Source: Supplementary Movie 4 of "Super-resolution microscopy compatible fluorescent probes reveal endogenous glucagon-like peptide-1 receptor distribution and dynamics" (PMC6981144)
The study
The authors make fluorescent peptide labels (LUXendins), built on the antagonist Exendin4(9-39), for the glucagon-like peptide-1 receptor (GLP1R), and test them in cells, islets, brain and living mice with several kinds of microscopy.

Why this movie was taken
It is part of the single-molecule work. Live CHO-K1 hamster cells stably expressing human SNAP-tagged GLP1R were given 100 pM LUXendin651 (far-red silicon rhodamine dye) for 20 min, a dose low enough to label only some receptors, then washed and imaged at 37 °C by TIRF, which lights up only a thin layer at the coverslip. White spots on grey are dye signal. The blue circles and lines are a software overlay, apparently detected particles and their tracks (the paper gives no key). Single panel, 400 frames, 47.5 nm per pixel (field about 24 µm wide); listed as 20 frames per second, with a 60 ms exposure in the methods. No clock or scale bar.

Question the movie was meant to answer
How do individual labelled receptors behave at or near the cell membrane over time when no activating ligand is added?

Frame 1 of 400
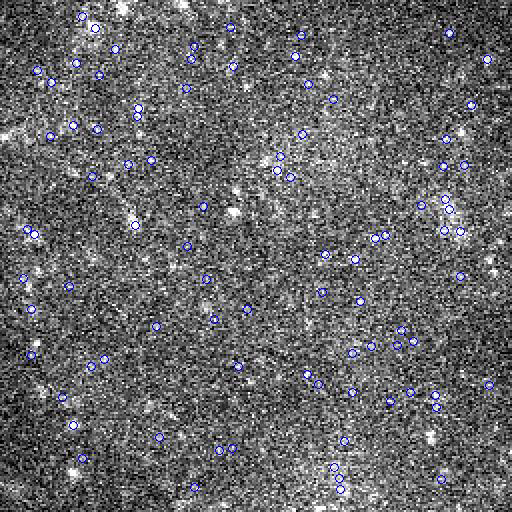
GLP1R is a class B G-protein-coupled receptor that, in β-cells, binds the incretin GLP-1 and raises cAMP through Gs, boosting glucose-stimulated insulin secretion. Agonist is known from other work to drive it into endosomes. Here the CHO-K1 cells carry human SNAP-GLP1R, and the label is an antagonist peptide that occupies the binding site without switching on signalling. The movie therefore asks how largely unstimulated receptors behave: whether they diffuse freely, are held in place by cytoskeletal fences, clathrin-coated pits or partner receptors, or enter the cell.

At this moment the basal membrane holds labelled receptors as scattered points, roughly 75 of them marked by the software in about 570 square micrometres. That sparseness reflects the 100 pM dose, so most receptors are probably present but dark. Many points are faint and diffraction-limited, as expected for single receptors or very small complexes, although some of the dimmest marks barely exceed noise. A few larger, brighter patches, several unmarked, could be receptor clusters, coated pits or vesicles close beneath the membrane; brightness alone cannot separate these. Some points sit side by side, but closeness at this resolution does not show dimerization. One frame says nothing yet about mobility.

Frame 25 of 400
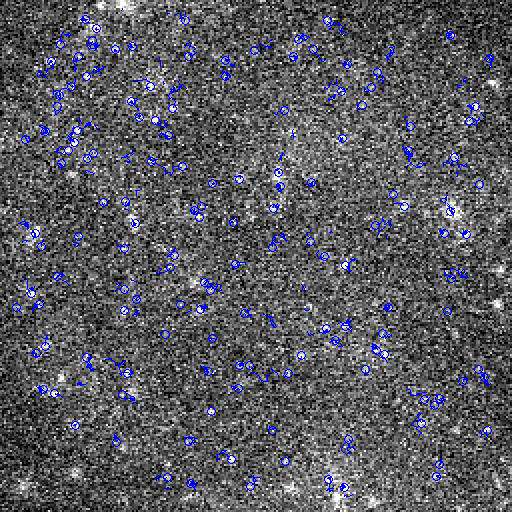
Labelled GLP1R is already showing mixed mobility in the basal membrane without agonist. Over 24 frames (about 1.2–1.4 s), some receptors leave winding tracks reaching roughly 1 µm, with reversals and no shared direction, as expected for thermal diffusion in the bilayer rather than motor transport or cell drift. Others stay within about 0.1–0.2 µm of their starting point, their tracks folding into tight knots. These are probably held by cytoskeletal corrals, coated pits or partner proteins, although localization noise and short tracks can also make a receptor look confined.

Marked particles rise to well over 100, mostly within the first few frames, while the number of visible spots hardly changes. Since free label was also washed away, the rise reflects the software picking up dim spots rather than receptor delivery. Tracks without a circle probably mark bleaching, blinking or lost links. One bright central patch is gone by frame 3, within about 0.1–0.2 s, and another shows only briefly; bleaching of one or a few dyes, or a vesicle leaving the TIRF layer, would explain this, and neither demonstrates endocytosis.

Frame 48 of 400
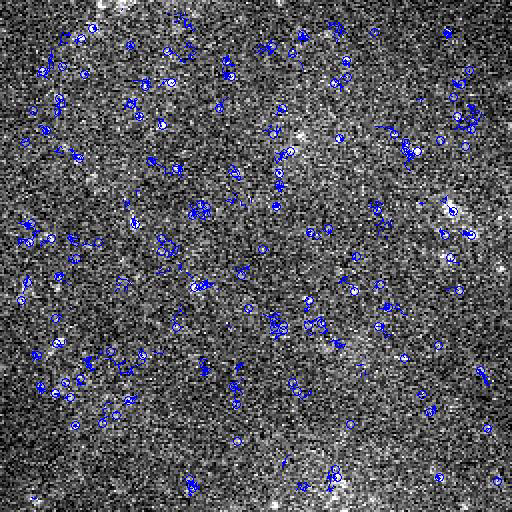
Labelled GLP1R keeps dividing into held and wandering populations, and over another 23 frames (about 1.2–1.4 s) the held state proves durable for some receptors. A few marked spots, including a stable pair about 0.6 µm apart near the middle of the imaged membrane, stay at almost the same positions while their tracks thicken into dense knots. Brief localization noise explains that less well; anchoring to the cortex, coated pits or partner proteins is more likely.

Elsewhere successive tracks fill the same roughly 1 µm patches, possibly membrane compartments, or one receptor repeatedly lost and re-detected. One track appears to travel nearly 1 µm and then stay beside a knotted neighbour from about frame 40, which would fit transient trapping, though the software could have swapped neighbours.

Marked particles drop to roughly a hundred, probably through bleaching, blinking or missed detection. Several bright patches fade while one near a cluster of tracks persists; none of this demonstrates internalization.

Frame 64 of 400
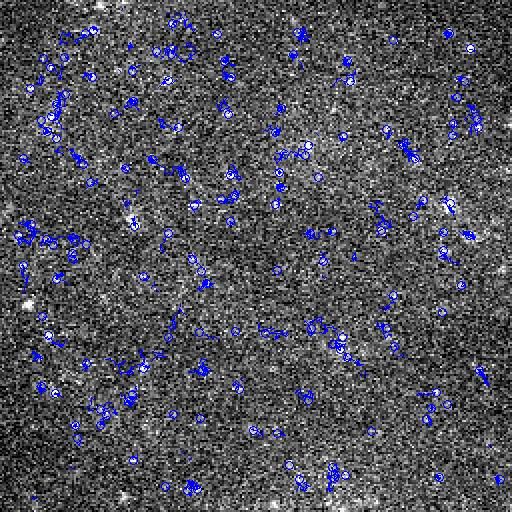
Labelled GLP1R remains split between held and wandering receptors over another 16 frames (about 0.8-1 s), and some held receptors now persist across all three intervals. The stable pair near the middle keeps its spacing, and a row of three marked receptors, roughly 0.7-0.8 µm apart, shifts by no more than about 0.1-0.2 µm, favouring local tethers over slow free diffusion.

A receptor may also have changed state. One broad, tangled track ends by frame 53, and about half a micrometre from its centre a brighter spot then stays within about 0.3 µm to the present. Slowing would concentrate its photons during each exposure, but a new arrival or a re-detected neighbour fits equally well. Other broad tracks vanish with their history, so their loss does not show that receptors left.

Beside the cell's left-hand tracks, a labelled spot brightens abruptly at frames 51-52. It is marked until frame 57, shifts by about 0.2-0.3 µm, and has settled in one place by about frame 60. Its circle is lost although it stays bright, so the missing mark is a tracking failure, not a different kind of object. A receptor becoming tethered, a dye switching on, or a small cluster nearing the coverslip would all fit.

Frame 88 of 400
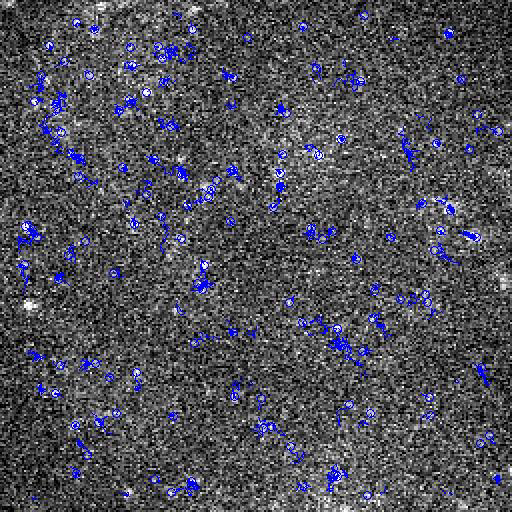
Labelled GLP1R keeps the same mixed behaviour over another 24 frames (about 1.2-1.4 s), but some confinement now looks leaky or elongated rather than fixed. Below the middle of the imaged membrane, one receptor is marked about 0.8 µm from the centre of its knotted track by frame 72. The knot is denser again by frame 80, which suggests an excursion and return before the track ends by frame 84. A loose corral or repeated weak binding would allow this; a linking error with a neighbour could mimic it.

On the cell's right-hand side, a few tracks have become narrow strips about 1 µm long, probably diffusion in an elongated compartment or around a slowly shifting structure. The stable pair, by contrast, barely moves, supporting firmer anchoring.

The bright left-hand spot, last marked at frame 57, also persists within about 0.1 µm at a steady brightness, as an anchored receptor or small cluster might. Nothing shows it budding or moving inward.

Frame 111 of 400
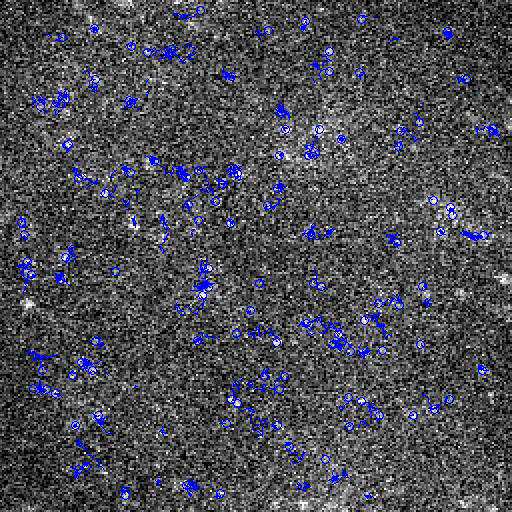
Labelled GLP1R keeps both modes of motion over another 23 frames (about 1.2-1.4 s), and the longest-held receptors now look anchored for seconds. Several isolated spots remain within about 0.1-0.2 µm of their earlier positions, favouring a durable tether, whose identity remains unknown. Broad tracks along the cell's left side persist to frame 107, but many are gone by frame 111. Receptors may have bleached or moved too far to be linked, so these losses are not evidence of uptake. Indeed, one held spot there stays bright at frame 111 without its circle, showing that tracking can fail while the labelled receptor remains.

On the right-hand side, one narrow track grows to roughly 1.2 µm, supporting diffusion along an elongated compartment. Another strip disappears, and a receptor is later marked at the same place, either re-detected or newly entering that patch. The bright left-hand spot goes almost dark at frames 98-99 and returns in place within about 0.1-0.2 s. Blinking of one or a few dyes on an anchored receptor explains so brief a gap better than a trip away from the membrane.

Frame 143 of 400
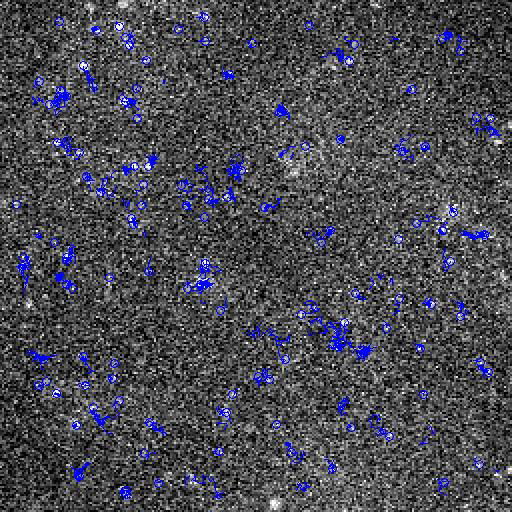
Labelled GLP1R stays both mobile and locally held over another 32 frames (about 1.6-1.9 s), and the confinement now looks spatially bounded. On the cell's right-hand side, the strip-like track becomes denser without clearly exceeding its earlier 1.2 µm length, as expected if a receptor repeatedly explores one elongated compartment. Right of the middle, another receptor's track fills into a compact knot; marks 0.5-0.7 µm away at frames 122 and 132 could be brief excursions from a leaky trap or separate neighbours.

Several isolated receptors hardly move. The bright left-side spot that had lost its circle is marked again within about 0.2 µm, consistent with the same receptor remaining there.

Two bright, unmarked spots change brightness without changing place. The one at the left edge repeatedly sinks to near background around frames 121-131 and has recovered by about 134. The other, near the lower edge, has been present since about frame 33 and brightens in a step near frame 125. Such in-place steps fit dyes switching between bright and dark states, or small shifts in distance from the coverslip; neither shows traffic into or out of the cell.

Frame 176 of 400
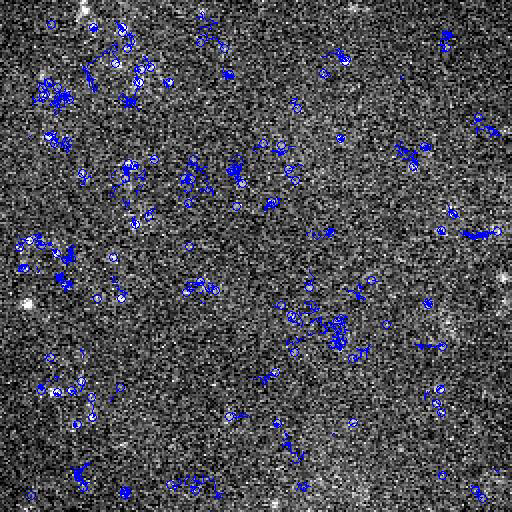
Labelled GLP1R now gives the clearest sign yet that confinement can be escaped without agonist. Near the cell's upper-left tracks, a receptor that had filled a narrow strip sits at its upper end to about frame 151, then leaves. It is about 1.4 µm away by frame 157 and 2 µm by frame 165, in a fairly direct path, after which it lingers and turns. A weakening tether or an opening in a cortical fence would allow this. The labelled spot itself can be followed along the way, but it covers about three times the distance a typical mobile receptor here covers in that time, so an unusually fast receptor, a brief directed pull or a swap with a neighbour all remain possible.

The right-hand strip, which I described as bounded at about 1.2 µm, now reaches about 1.7 µm with its receptor at the far end, so that boundary is probably leaky too.

Other receptors stay firmly held. Two dense knots end, below the middle by frame 154 and above it by frame 159, through bleaching, release or lost detection.

The bright left-hand spot brightens by about 70% in one step near frame 173, in place, as a second dye switching on or a small move toward the coverslip would do. The lower one changes little; neither shows internalization.

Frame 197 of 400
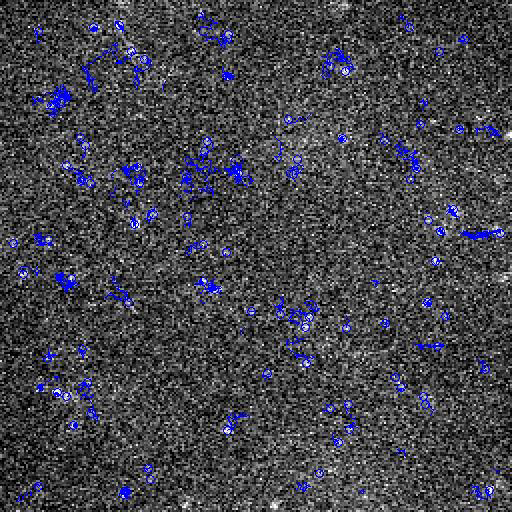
Labelled GLP1R keeps both behaviours over another 21 frames (about 1.1-1.3 s), but the bright left-hand spot, held in one place for about 7-8 s, now disappears. It is at full brightness in frame 192 and at background in 193, a single exposure later. At its peak it is only about as bright as the brightest individually tracked receptors, so it need contain no more than one or a very few dyes, and bleaching is the simplest explanation. A small vesicle leaving the TIRF layer would be expected to fade more gradually but is not excluded. No lateral spread suggests fusion, and neither budding nor inward travel is visible.

On the right-hand side, the receptor that ran to the far end of its strip is still marked there, extending the track to nearly 2 µm; it may have been caught again outside its first compartment. Above the middle, tracks around a compact knot widen to about 1.4 µm with two marked receptors, so release and a neighbour's arrival are both possible.

Several isolated receptors remain held. Some dense tracks end between frames 190 and 197, probably through bleaching, release or lost detection.

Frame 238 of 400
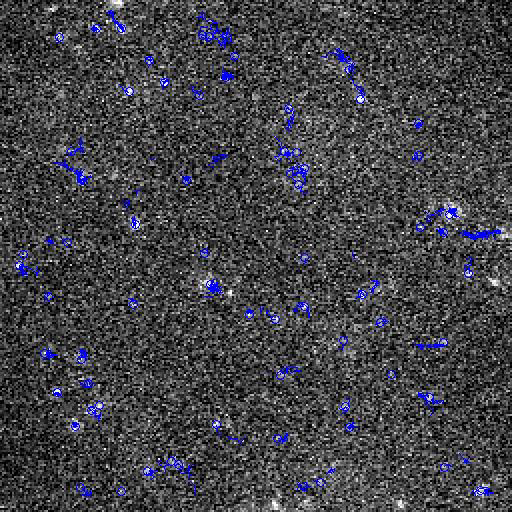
Labelled GLP1R again shows escape alongside stable holding over 41 frames (about 2-2.5 s). Right of the middle near the upper edge, a receptor that had circled within a compact patch leaves it from about frame 214-217, and by frame 238 sits about 1.5 µm away. A leaky corral or broken weak contact would allow this. One bright spot can be followed the whole way, so the second, fainter mark left in the patch is probably another particle rather than a sign of wrong linking.

Held receptors outlast wanderers. Left of the middle, the broad tangle disappears between frames 224 and 231, yet one receptor within it stays in its compact knot, suggesting that tethered and freely moving receptors shared that patch.

Marked particles fall from nearly 90 to about 65, probably mainly through bleaching or lost detection. Marks also miss some labelled particles. The right-hand strip's receptor loses its circle by frame 204 while a fainter signal stays at the strip's far end. Near the right-hand edge, a bright unmarked spot rests in place from about frame 212 to 230, then moves nearly 1 µm, another instance of holding followed by motion.

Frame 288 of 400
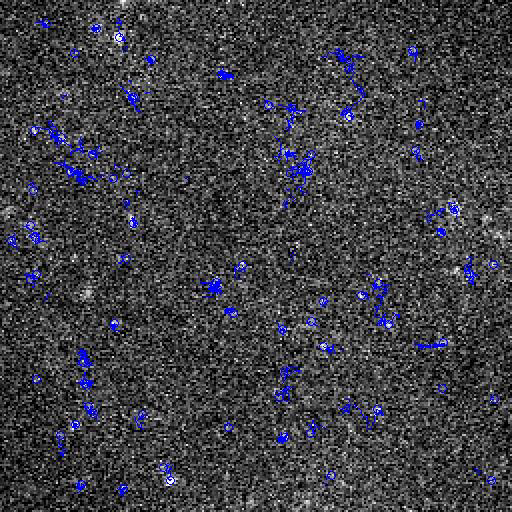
Labelled GLP1R can apparently escape confinement and then be caught again, still without agonist. Over 50 frames (about 2.5-3 s), the receptor that left its patch near the upper edge moves about another 0.7 µm by frame 246. It then stays within roughly 0.4 µm through frame 288 as its track tightens into a knot. Free diffusion between scattered traps would produce this; the same bright spot is visible throughout, which makes a linking error unlikely.

On the cell's lower right, another receptor is marked at one end of a narrow strip about 1.4 µm long, then near its middle, and back at the same end by frame 280. Thermal diffusion along an elongated compartment explains that reversal better than directed transport. The longer strip above it ends between frames 263 and 271, probably through bleaching or lost detection.

Two bright unmarked spots end abruptly. The mobile one near the right-hand edge is lost between frames 245 and 248, and the one near the lower edge between 246 and 247, after holding its place for some 11-13 s. Loss at full brightness within one or a few exposures fits bleaching of one or a few dyes; no movement into the cell is visible.

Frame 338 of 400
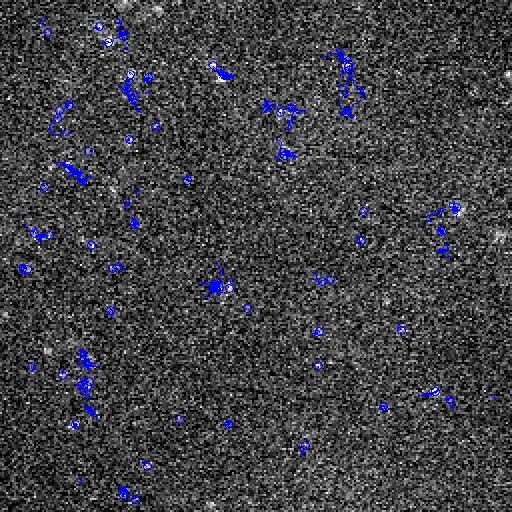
Labelled GLP1R now shows that a trap can let go as well as catch, still without agonist. Over 50 frames (about 2.5-3 s), the receptor that knotted after leaving its upper-edge patch stays there to about frame 296, a hold of about 2.5-3 s in all. It then jumps nearly 1 µm by frame 300, lingers to about 313, and by 338 is some 2.1 µm from the knot, back in the original patch. The return path differs from the outward one, which suits diffusion between weak traps better than a fixed track, and one bright spot can be followed all the way.

By contrast, the lower-right receptor I described as reversing along its strip is marked only at one end until frame 313, as if caught there; its track ends by 321.

Firm holding continues too. Left of the middle, a site marked at the same point since the first frame loses about two thirds of its brightness in one step at frame 326, yet stays marked. A dye may have bleached or switched off beside a dimmer one still held there.

The dense knot near the middle persists, now with a second marked receptor about 0.5 µm away: a neighbour or a partial escape. Marked particles fall to about 55, probably mainly through bleaching or lost detection, so the surviving tracks increasingly overrepresent held receptors.

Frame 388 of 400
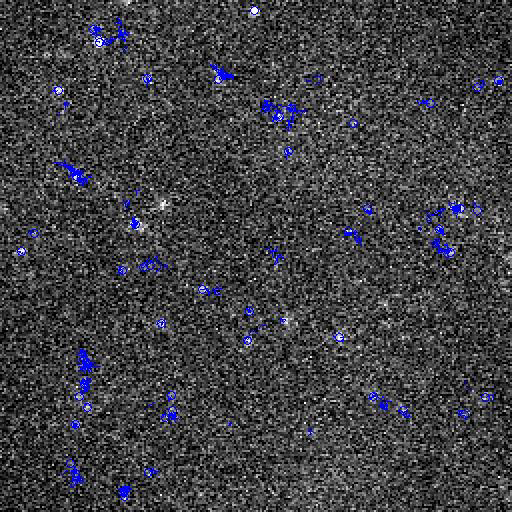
Labelled GLP1R stays split between confined and mobile receptors over another 50 frames (about 2.5-3 s), but some of the longest-held tracks now end. The dense knot near the middle goes by frame 344, yet receptors remain marked within about 0.7 µm of that site through frame 388. The membrane there may trap successive receptors, although a re-detected original or a passing neighbour fits too. Two knots near the left edge end between frames 371 and 380.

The receptor that returned to its upper-edge patch does not stay there. By frame 366 it has moved about 0.8 µm back along its return path and sits within about 0.05 µm for over 1 s, firmer than its earlier hold. It disappears between frames 387 and 388 at full brightness, which looks like bleaching of a single dye, so this trap outlasted the label.

On the cell's left side, a receptor still explores a strip about 1.7 µm long, without visibly escaping: an elongated, diffusion-permitting compartment. The knot near the lower edge barely shifts. The dimmed site left of the middle brightens again in a step at about frame 386, through a dye recovering or another receptor being caught at the same point.

Marked particles fall to about 45, probably mainly through bleaching or lost detection, so track length underestimates how long receptors are held. No uptake is demonstrated.

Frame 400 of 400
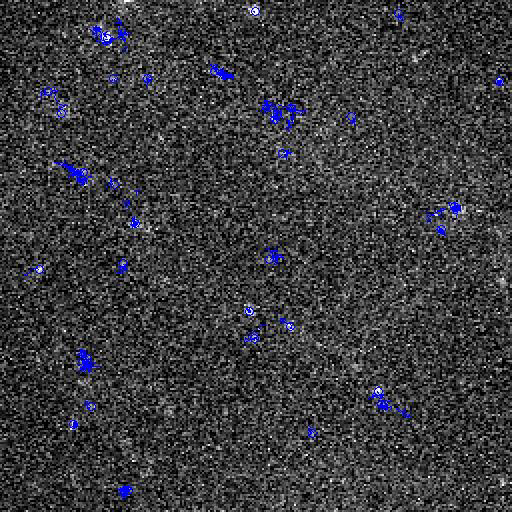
Labelled GLP1R ends the recording with its mixed behaviour intact, still without agonist. Over these 12 frames (about 0.6-0.7 s), isolated receptors near the middle and lower edge barely shift, as expected for firm anchoring. The receptor in the left-hand strip remains inside it, while another near the middle moves about 0.4 µm from its earlier mark. Above the middle, a track without a circle at frame 388 is marked again from frame 392 and fills a compact patch, fitting a receptor that blinked or was missed rather than left.

Marked particles fall from about 45 to roughly 30, with many tracks across the cell ending together after frame 398. Such synchrony suggests tracking stopping at the movie's end more than release or uptake.

Over about 20-24 s, the tracks suggest diffusion punctuated by trapping, some of it reversible. The traps' identity remains unknown, and no internalization was demonstrated, though the antagonist-bound minority may not represent every unlabelled receptor.

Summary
GLP1R, a Gs-coupled incretin receptor, sits in the basal membrane of these CHO-K1 cells carrying an antagonist label that should not activate it. Over about 20-24 s, labelled receptors appear to alternate between diffusion and trapping. From the first second or so, some wander about 1 µm while others stay within 0.1-0.2 µm. Among the brighter, longer-lasting spots, about a quarter stay within roughly 0.1 µm over 15 frames; the most mobile third spread like free diffusers, at roughly 0.1 µm²/s. Two sites, left of the middle and at lower left, stay lit and marked within about 0.05-0.1 µm for the whole recording.

Other confinement leaks. One receptor leaves a strip after frame 151 and is 2 µm away by 165. Another leaves its patch at about frame 214-217, is held 2.5-3 s (frames 246-296), returns by 338, and is pinned at a third place from frame 366 until it vanishes in one step after 387. The same spots can be followed in Supplementary Movie 3, which shows this recording without the overlay, so linking errors are unlikely for the second. Thermal motion between cortical fences or weak binding sites would probably suffice. Marked particles rise above 100 early, as the software picks up spots already there, then fall to about 30, probably mainly through bleaching or lost detection.

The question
The movie answers partly. Without agonist, labelled receptors show mixed, switchable mobility: some diffuse, some explore compartments, and some stay nearly immobile for seconds. Frames 25-64 show the mixture, 151-165 and 214-387 show escape and recapture, and 1-400 show durable holding. No tracked receptor was shown to internalize, but TIRF cannot tell entry from bleaching or missed detection.

The movie gives only a rough mobility, biased toward bright, trackable spots; it does not give the traps' identity or the receptors' oligomeric state. With no agonist or unlabelled comparison, it cannot show how activation changes mobility, or whether the antagonist itself affects it. In other cells, the agonist exendin-4 slows GLP1R diffusion and increases clustering, with some oligomers already present at rest [PMC6716783].

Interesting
1. Some sites hold label throughout. The one left of the middle dims and recovers in steps (frames 326 and 386) without moving; a site near the lower edge empties around frame 229 and is marked again later. They may be durable traps filled by successive receptors, or one receptor with blinking dyes. Persistence is fairly sure; cause is not. Two-colour labelling with clathrin or caveolin markers, and maps of successive arrivals, would test this.

2. Elongated confinement persists: a lower-right strip about 1.4 µm long occupies nearly the same place at frames 176 and 288, and a left-hand one at 288 and 400. Actin fences or membrane folds may guide diffusion. Moderately sure of the shape, unsure of the cause. Imaging actin and membrane, then perturbing actin, would test it.

3. Two bright, mostly unmarked spots stay in place for about 7-8 s (left edge, frames 51-192) and 11-13 s (lower edge, about 33-246), flicker or step in brightness, then vanish within one exposure. The left one peaks no brighter than single tracked receptors, so both may be immobile receptors whose last dye bleached rather than vesicles; moderate confidence. Receptors stuck to the glass are another possibility. Step counting at lower excitation, a pH-sensitive receptor tag and alternating TIRF and epifluorescence would separate bleaching, departure and fusion.

